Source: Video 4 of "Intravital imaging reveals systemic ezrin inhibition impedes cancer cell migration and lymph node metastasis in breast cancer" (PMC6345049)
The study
The authors image mouse breast cancer cells inside the tumour-draining inguinal lymph node of living, anaesthetised mice, exposed by skin-flap surgery, and test what the cytoskeleton-membrane linker protein ezrin does in them.

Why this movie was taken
It is the drug-treated member of a pair; Video 3 is the companion movie. GFP-EO771 LMV cells (a lung-metastatic variant) were injected under the skin of the left flank of female prox1-mOrange2 lymphatic reporter mice. About day 20, the mouse received the ezrin inhibitor NSC668394 (0.5 mg/kg, i.p.) 24 h and 6 h before imaging. Green: GFP cancer cells. Orange: prox1-mOrange2 lymphatic endothelial cells. Single panel, spinning-disk confocal, 20x objective; the related figure uses maximum projections of 4–6 µm. The printed clock runs from 00:00:00 to 00:41:31, apparently h:min:s. The methods give one image every 30–60 s, which does not match the number of frames in the file, so the frame interval is uncertain. Scale bar 25 µm. The frames carry no treatment label; treatment is taken from the caption.

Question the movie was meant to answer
How do the cancer cells in the draining lymph node behave over time when the mouse has received the ezrin inhibitor?

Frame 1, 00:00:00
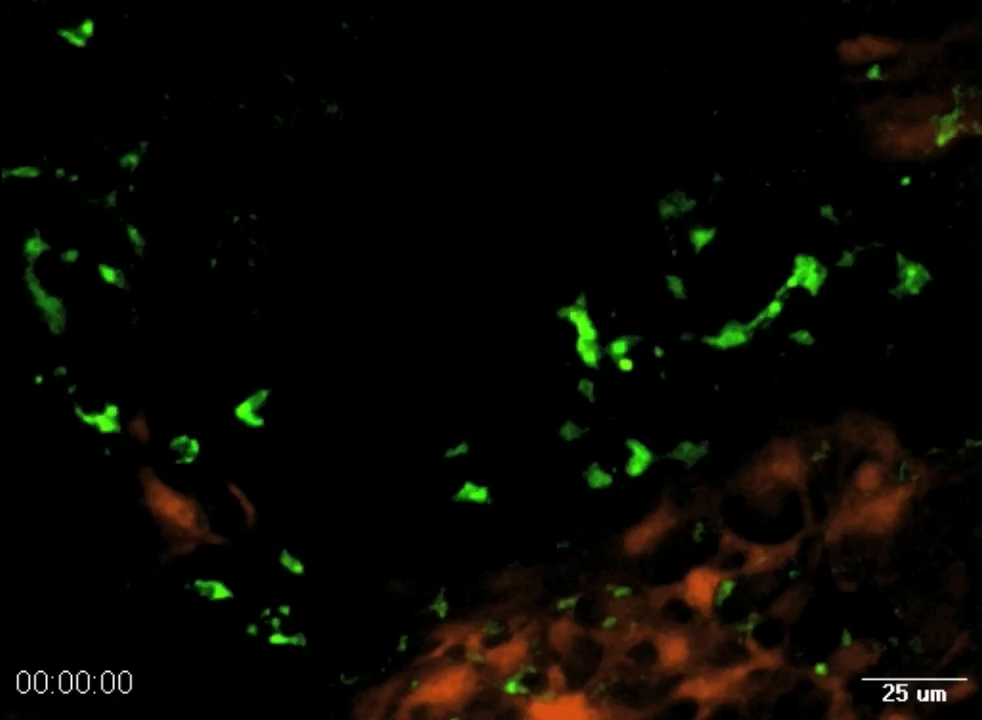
This lymph node receives lymph draining from the flank tumour, and with it tumour cells. Lymph normally enters the subcapsular sinus and filters through sinuses lined by lymphatic endothelium, where arriving cells can lodge, cross into the node tissue or move on. The prox1-mOrange2 endothelial cells here form a perforated meshwork, probably a sinus network, its dark gaps perhaps occupied by unlabelled immune cells.

GFP cancer cells are already dispersed through the node: many lie in the unlabelled territory beyond the endothelium, while smaller, dimmer profiles lie among the endothelial cells. Their shapes are varied: compact and angular, V-shaped, or drawn out into a chain about 30 µm long that may be one stretched cell or several in contact. A faint strand joins two neighbours near the meshwork. The smallest pieces could be fragments, or parts of cells cut by the thin optical slab.

Ezrin, once phosphorylated at Thr567, ties the plasma membrane to cortical actin, and NSC668394 is known to block that phosphorylation. The test is whether cells with weakened anchorage still extend protrusions and travel. After two doses they are clearly not uniformly rounded, but elongation alone does not show migration, and this frame cannot confirm ezrin inhibition.

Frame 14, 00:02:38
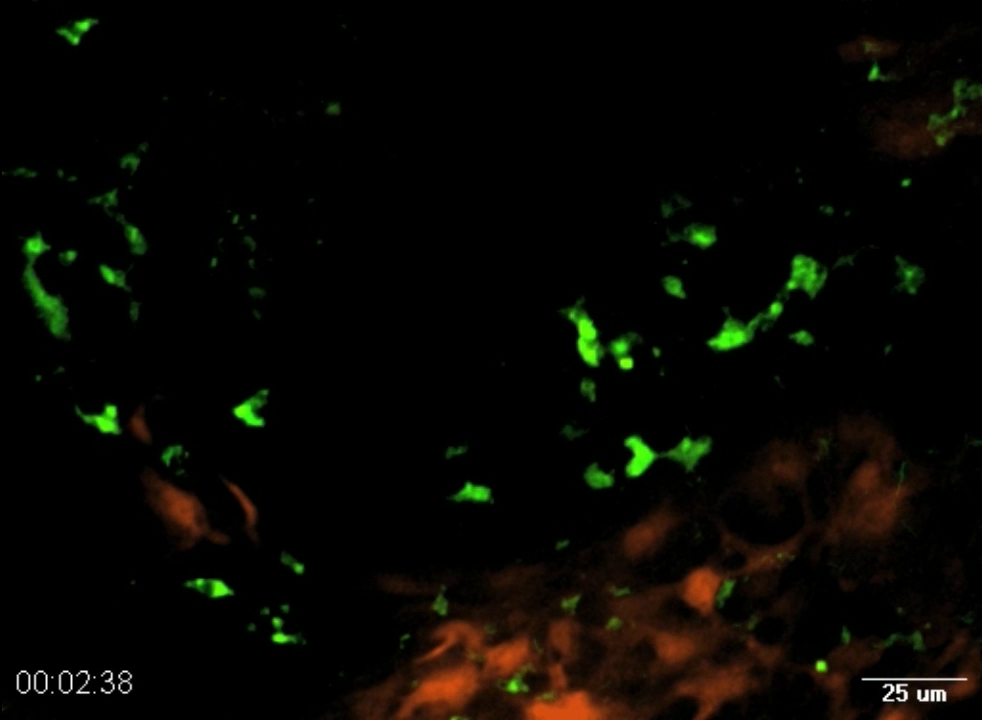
Most cancer cells are holding their places while their edges remodel. Over 2 min 38 s nearly every cell body stays within a micrometre or two of where it began. Fast amoeboid migration, several µm/min in other tumours, would already show, whereas slow mesenchymal crawling would not, so this does not yet amount to arrest by the inhibitor.

The clearest shape change is at the chain's end nearer the endothelium: its tapered tip shortens and the end broadens into a wedge, probably by local retraction and actomyosin contraction, while the opposite end stays put. Beside the meshwork, the V-shaped cell and its neighbour now show a more continuous bridge, which could be a strengthening contact or a strand coming into the optical slab.

The exception is the round hollow cell beside the isolated endothelial cells. Its outline slides roughly 3 µm, away from the smallest of them, while its ring fades to a crescent. Because its neighbours do not slide with it, some of this is probably real movement. The fading is harder to read: with other cells dimming and parts of the endothelium too, a slight focal shift is as likely as contraction or departure.

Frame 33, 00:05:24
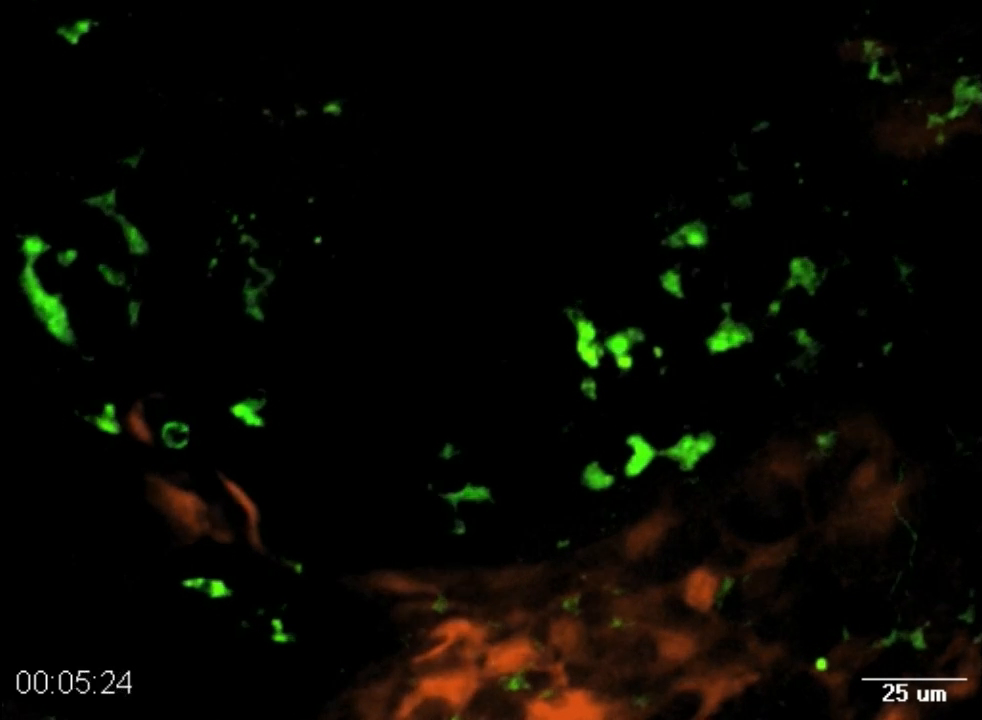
One small hollow cell is moving while its neighbours stay anchored. The crescent beside the isolated endothelial cells becomes a full ring and shifts about 6 µm toward the smallest of them, nearly all between 00:03:08 and 00:04:39, near 4 µm/min, then stops there. Because surrounding cells keep their places, this is real displacement and shows that at least some GFP-positive bodies can still move after treatment. The earlier crescent was therefore not departure. The dark centre could be a nucleus or vacuole within a thin GFP-filled rim. At only about 7 µm across, it might also be a fragment or an immune cell carrying tumour GFP, so it is weak evidence about cancer-cell motility.

Elsewhere the cancer cells barely move, and the strand between the V-shaped cell and its neighbour persists. The chain comes apart: its two thin links weaken from about 00:03 and are lost within the last 30 s, leaving both end bodies and the central bead where they were. Links that fade with no recoil of the ends fit thin strands leaving the optical slab better than ruptured contacts, and new profiles appear nearby as the endothelial meshwork changes, though gradual thinning of a real link is not excluded.

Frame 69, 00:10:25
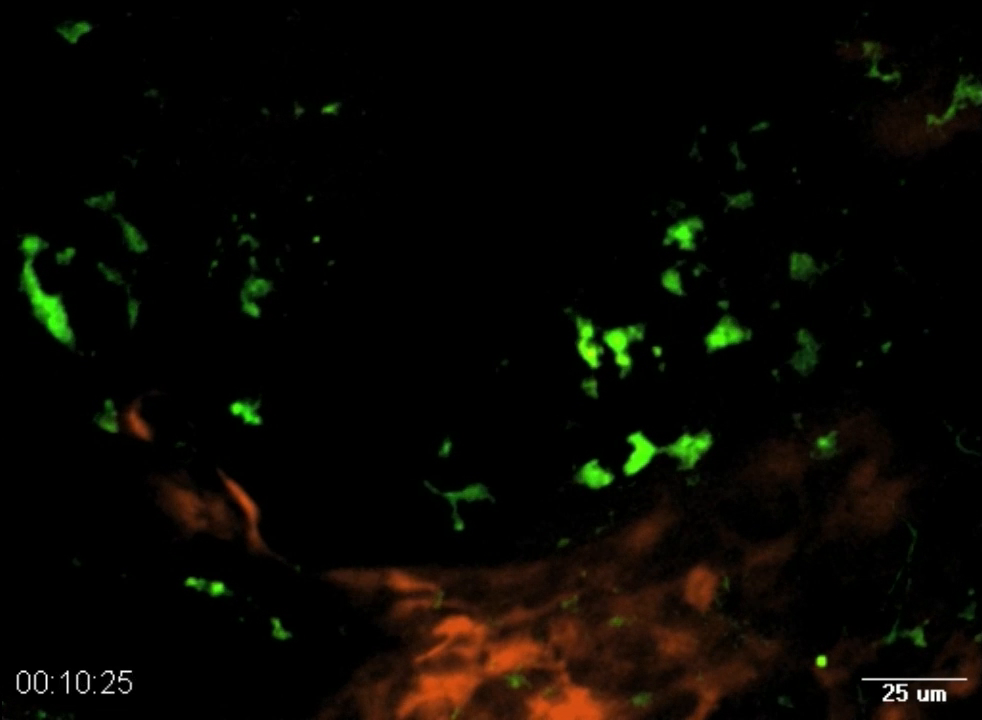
Nearly all the tumour cells remain anchored, and the one moving body turns back. The hollow cell leaves the smallest endothelial cell and retraces about 5 µm, some 3 µm of it in the first 45 s, to end within about a micrometre of where it lay at 00:00:00. This is confined wandering with little net travel, perhaps a cell turning within a small tissue pocket, not passage along the sinus. Its rim then breaks up and is barely detectable by 00:08:39, with faint arcs left at the same spot. The adjacent endothelial cell stays, so it probably slipped out of the thin optical slab. Collapse is also possible, so its fate cannot be read as death.

The branched cell near the sinus meshwork keeps its body in place while its thin arms become clearer, one reaching roughly 8 µm. The swollen tips show first, as separate dots already at their final positions, and the stalks between them and the body fill in later. Outgrowth would advance a tip away from the body, so arms lying slightly out of the slab and coming into focus fit better. The V-shaped cell stays bridged to its neighbour for the whole interval, favouring a stable contact or shared process over chance overlap.

Thin processes therefore persist after NSC668394, while net travel stays small. That stillness cannot be credited to ezrin inhibition from this movie alone.

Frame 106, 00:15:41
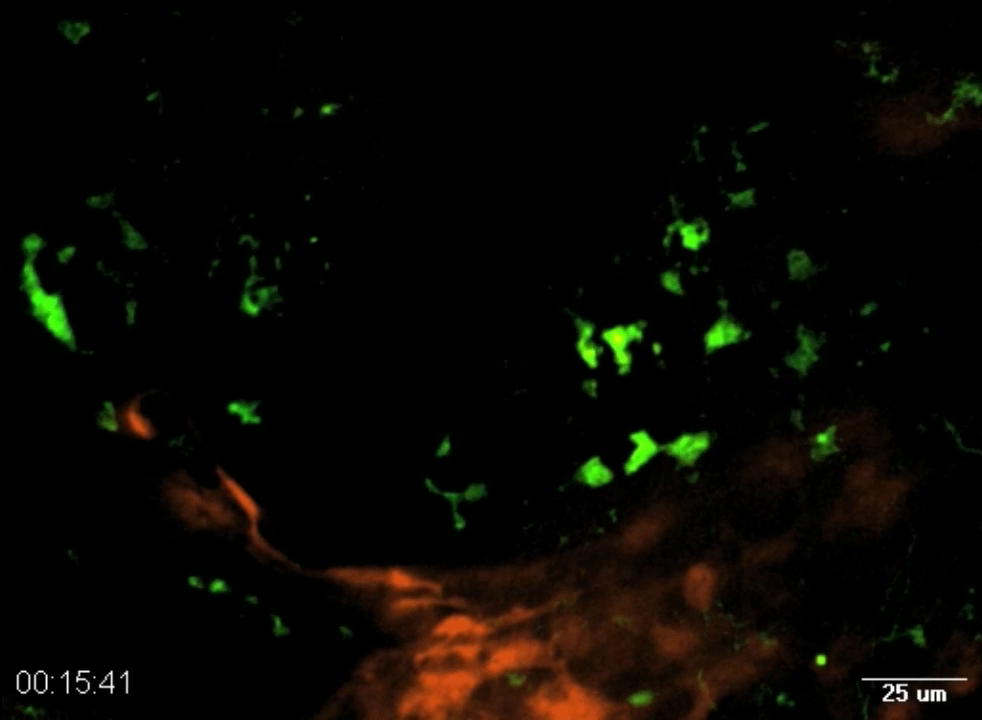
The cancer cells stay anchored and reshape in place: over five more minutes nearly all the bodies keep their positions, including both end bodies of the former chain, now separate. The branched cell near the sinus meshwork goes from a broad lobe with thin arms to three slender arms with swollen ends. Its downward arm stays about 8 µm long, so the cell is either redistributing cytoplasm or presenting a different level to the optical slab, not extending. In another mouse tumour model, structures carrying tumour-derived fluorescent protein in the draining node were dendrite-shaped, changed shape and did not travel; most lay on follicular dendritic cells [PMC4358226]. This cell could be such a host cell.

Beside the V-shaped cell, the compact cell gains a faint process along the sinus margin. Its tip appears by 00:11:55, about 5 µm beyond the body, and then holds that position while the stalk comes and goes, again more like a process drifting into focus than one growing.

In the upper cluster, one cell changes from a lumpy mass to a partly hollow body with fine side processes, suggesting that its cortex can still remodel. The V-shaped cell's bridge persists.

A thin endothelial strand gradually becomes visible between the isolated endothelial cells and the meshwork, suggesting they belong to one sinus lining. Focal drift explains this better than endothelial growth within minutes.

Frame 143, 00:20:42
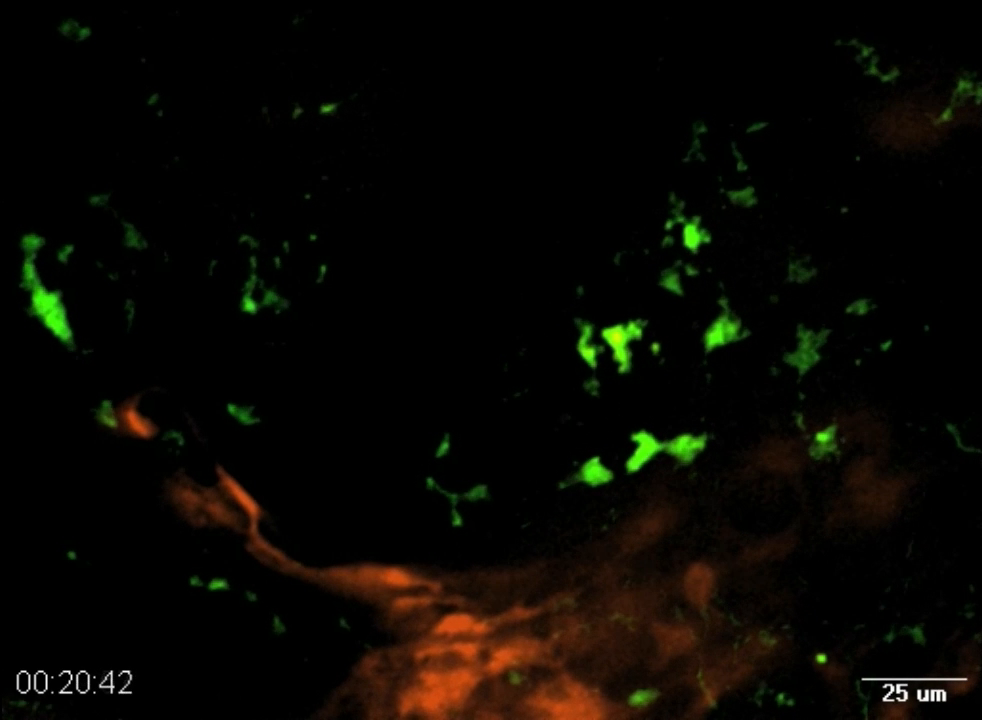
The tumour cells remain anchored, and the processes they carry are stable. The compact cell beside the V-shaped cell shows its process along the sinus margin more clearly from about 00:18, but the tip was already there when the interval began and shifts by less than a micrometre while the stalk brightens and dims. Its body does not move. This is therefore an existing process filling with cytoplasm or moving better into the optical slab, not new outgrowth, and like the branched cell's three steady arms it shows that treated cells can hold thin extensions, not that they are advancing them.

In the upper cluster, the partly hollow cell becomes a compact mass with small side pieces, so its earlier hollowing was reversible, through cortical reshaping or a shifting optical section. Its centre moves little. In the beaded group of GFP bodies beyond the isolated endothelial cells, a dim side lobe begins to separate from a brighter body. This could be one cell pulling away from another, or a single irregular cell cut differently. The V-shaped cell's bridge persists and looks slightly thicker, consistent with a stable connection.

The endothelial strand becomes broader and more continuous with the meshwork, supporting a single sinus lining drifting slowly into focus.

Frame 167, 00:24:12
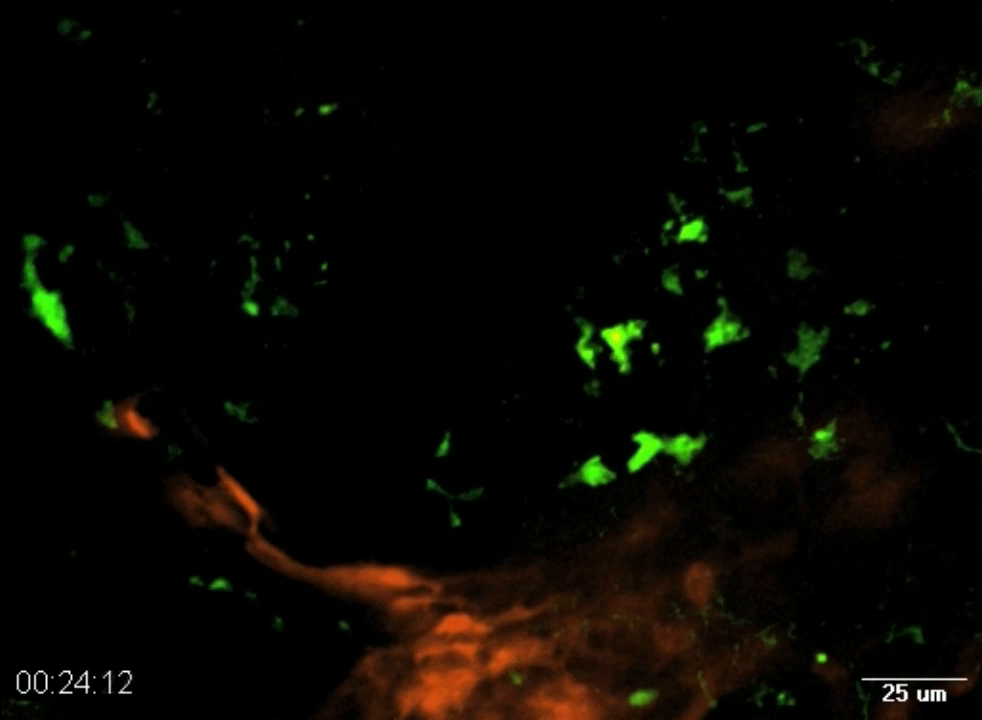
The tumour cells remain anchored, and their processes hold without advancing. The compact cell beside the V-shaped cell keeps its process along the sinus margin, but over 3.5 min the tip stays in place and the body does not follow. The tip may be held by an adhesion, or assembly and retraction may be balanced. Either way, the process has not led to migration.

The branched cell keeps its three-armed layout while its arms gradually thin and dim, and the link to the downward arm is almost lost by the end. Arm tips that stay in place argue against active retraction. Several other dim cells, including the one between the isolated endothelial cells and the branched cell, fade or break up too, so slight focal drift is likelier than shared contraction or death, although the nearby endothelium barely changes.

In the upper cluster, the bright cell gathers into a smoother, broader wedge, perhaps through cortical contraction. In the beaded group beyond the isolated endothelial cells, the dim side lobe becomes a separate body about 7 µm from its bright partner, which stays put. The V-shaped cell's bridge persists, again favouring a stable connection.

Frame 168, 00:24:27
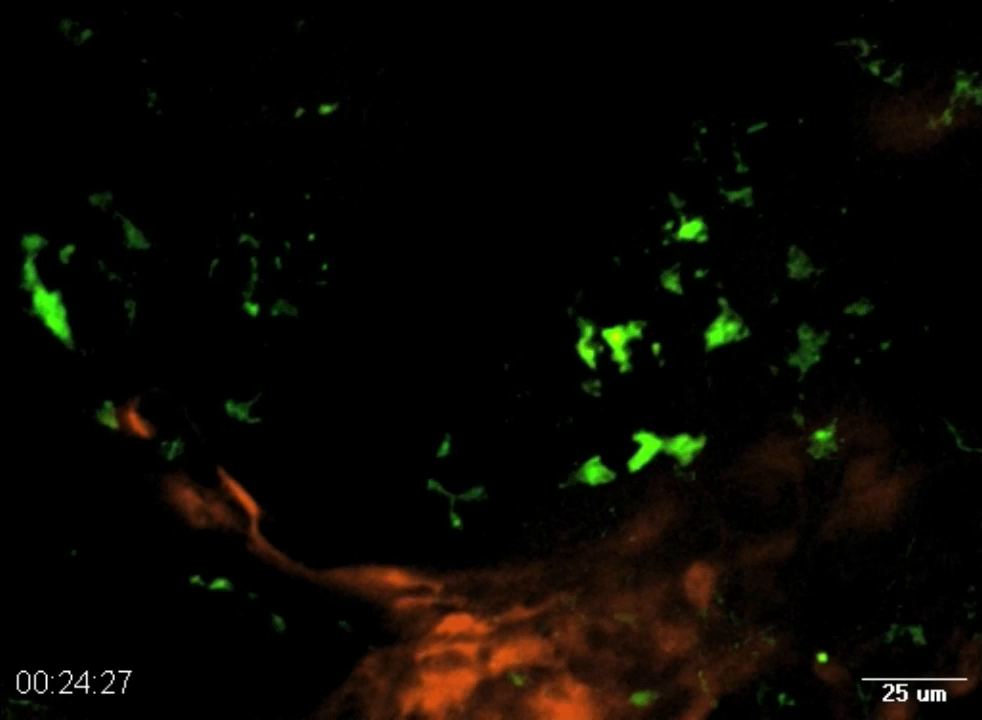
The tumour cells have not moved in these 15 s, but the branched cell shows that its arms were never lost. The link to its downward arm, almost gone a moment ago, is a continuous thin neck again, with all three swollen tips in the same places. Regrowing and rejoining an arm that precisely in 15 s is unlikely, so the earlier thinning was probably the neck slipping out of the optical slab, as suspected.

Other cells support this. The dim cell between the isolated endothelial cells and the branched cell regains two fine processes. A round, mottled GFP profile also brightens sharply in the very pocket beside the isolated endothelial cells where the hollow cell had faded, so that cell probably never left or died but lay just outside the slab. Meanwhile another profile below the sinus strand fades and the endothelial lining itself dims and narrows. Such simultaneous gains and losses fit a small focal step rather than a shared cell response.

The compact cell's process and the V-shaped cell's bridge hold steady.

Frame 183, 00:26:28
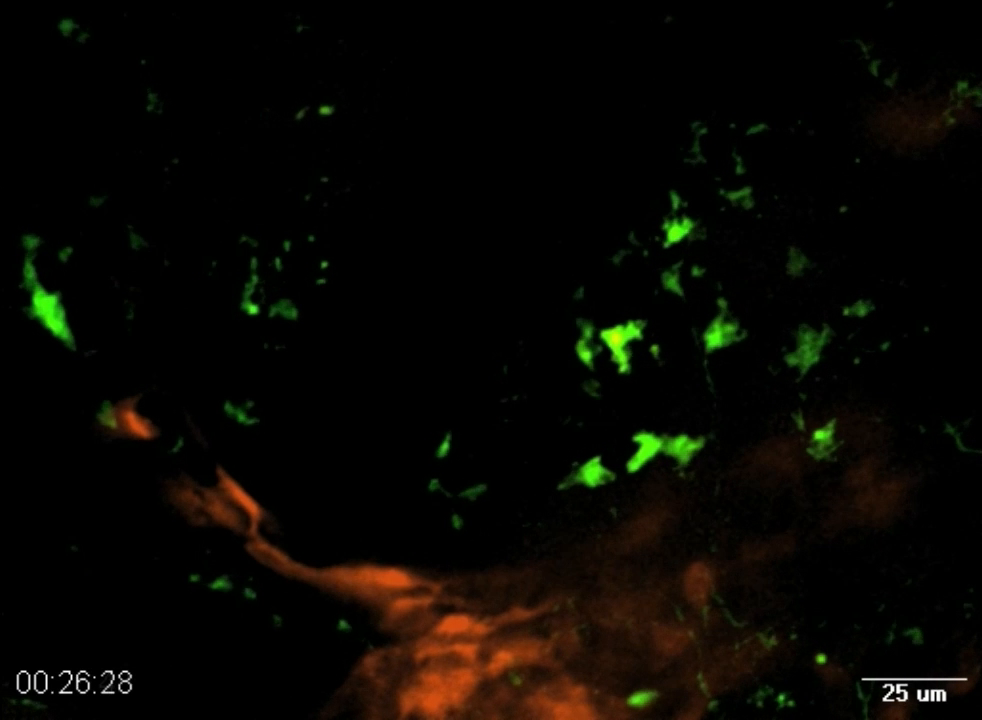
Most tumour cells still hold their ground, and the branched cell again appears to come apart. The neck to its downward arm disappears in one step between about 00:24:58 and 00:25:28, then the junction of the other two arms dims until three separate pieces remain. The swollen tips barely move, whereas active retraction should pull them inward. At the same step, the endothelial lining broadens and fine GFP-positive threads appear in the sinus region, so the cell is probably still whole, with its thin centre out of the optical slab. A thread about 10 µm long below one upper-cluster cell appears too abruptly to count as new outgrowth.

More gradual is the compact upper-cluster cell: its bright mass shifts sideways by roughly 3 µm in 2 min and joins a neighbouring upper piece, while the cells around it stay put. This could be the body starting to move or cytoplasm shifting within a remodelling cell, and refocusing may contribute.

The compact cell near the sinus keeps its process, which looks sturdier without gaining reach, and the V-shaped cell's bridge persists.

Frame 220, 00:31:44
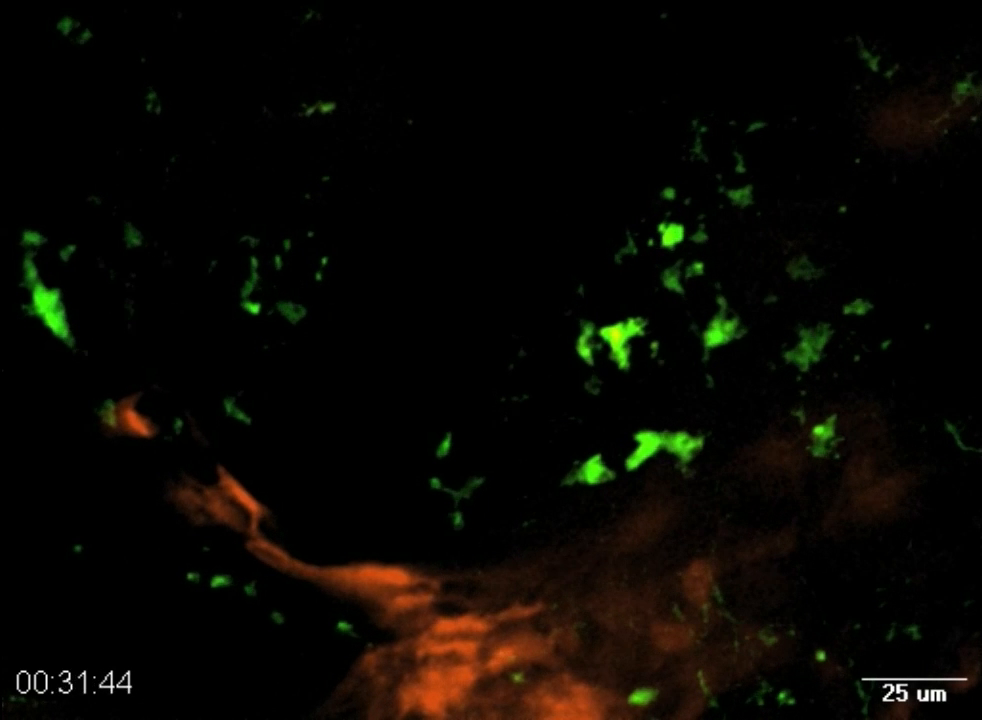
Most tumour cells stay anchored, and the branched cell proves whole again, supporting the earlier view that its thin centre had left the optical slab. Its arms rejoin over the interval, the downward neck last, near the end, with all three swollen tips still in place. Part of the endothelium dims over the same period, again consistent with focal drift.

The clearest remodelling is in the upper cluster. The compact cell passes through a partly hollow, irregular stage before gathering into a smooth, blocky body by 00:31:44, while the piece above it becomes a separate rounded profile. This could be cortical contraction with withdrawal of a connecting process, though a bridge out of the slab would look the same. Its centre also creeps another 1.5 µm in the direction it had begun to shift. In the beaded group, the body that separated from its bright partner drifts a further 2 µm away, so slow displacement is not unique to one cell.

A thread roughly 40–50 µm long, running from this cluster toward the sinus along the line of the short thread seen earlier, shows faintly by 00:29:59, is clearest at 00:30:44 and is reduced to short pieces a minute later. Repeated appearance on one path is too fast for cell outgrowth and fits a pre-existing fibre or process crossing focus. The process of the compact cell near the sinus thickens without lengthening.

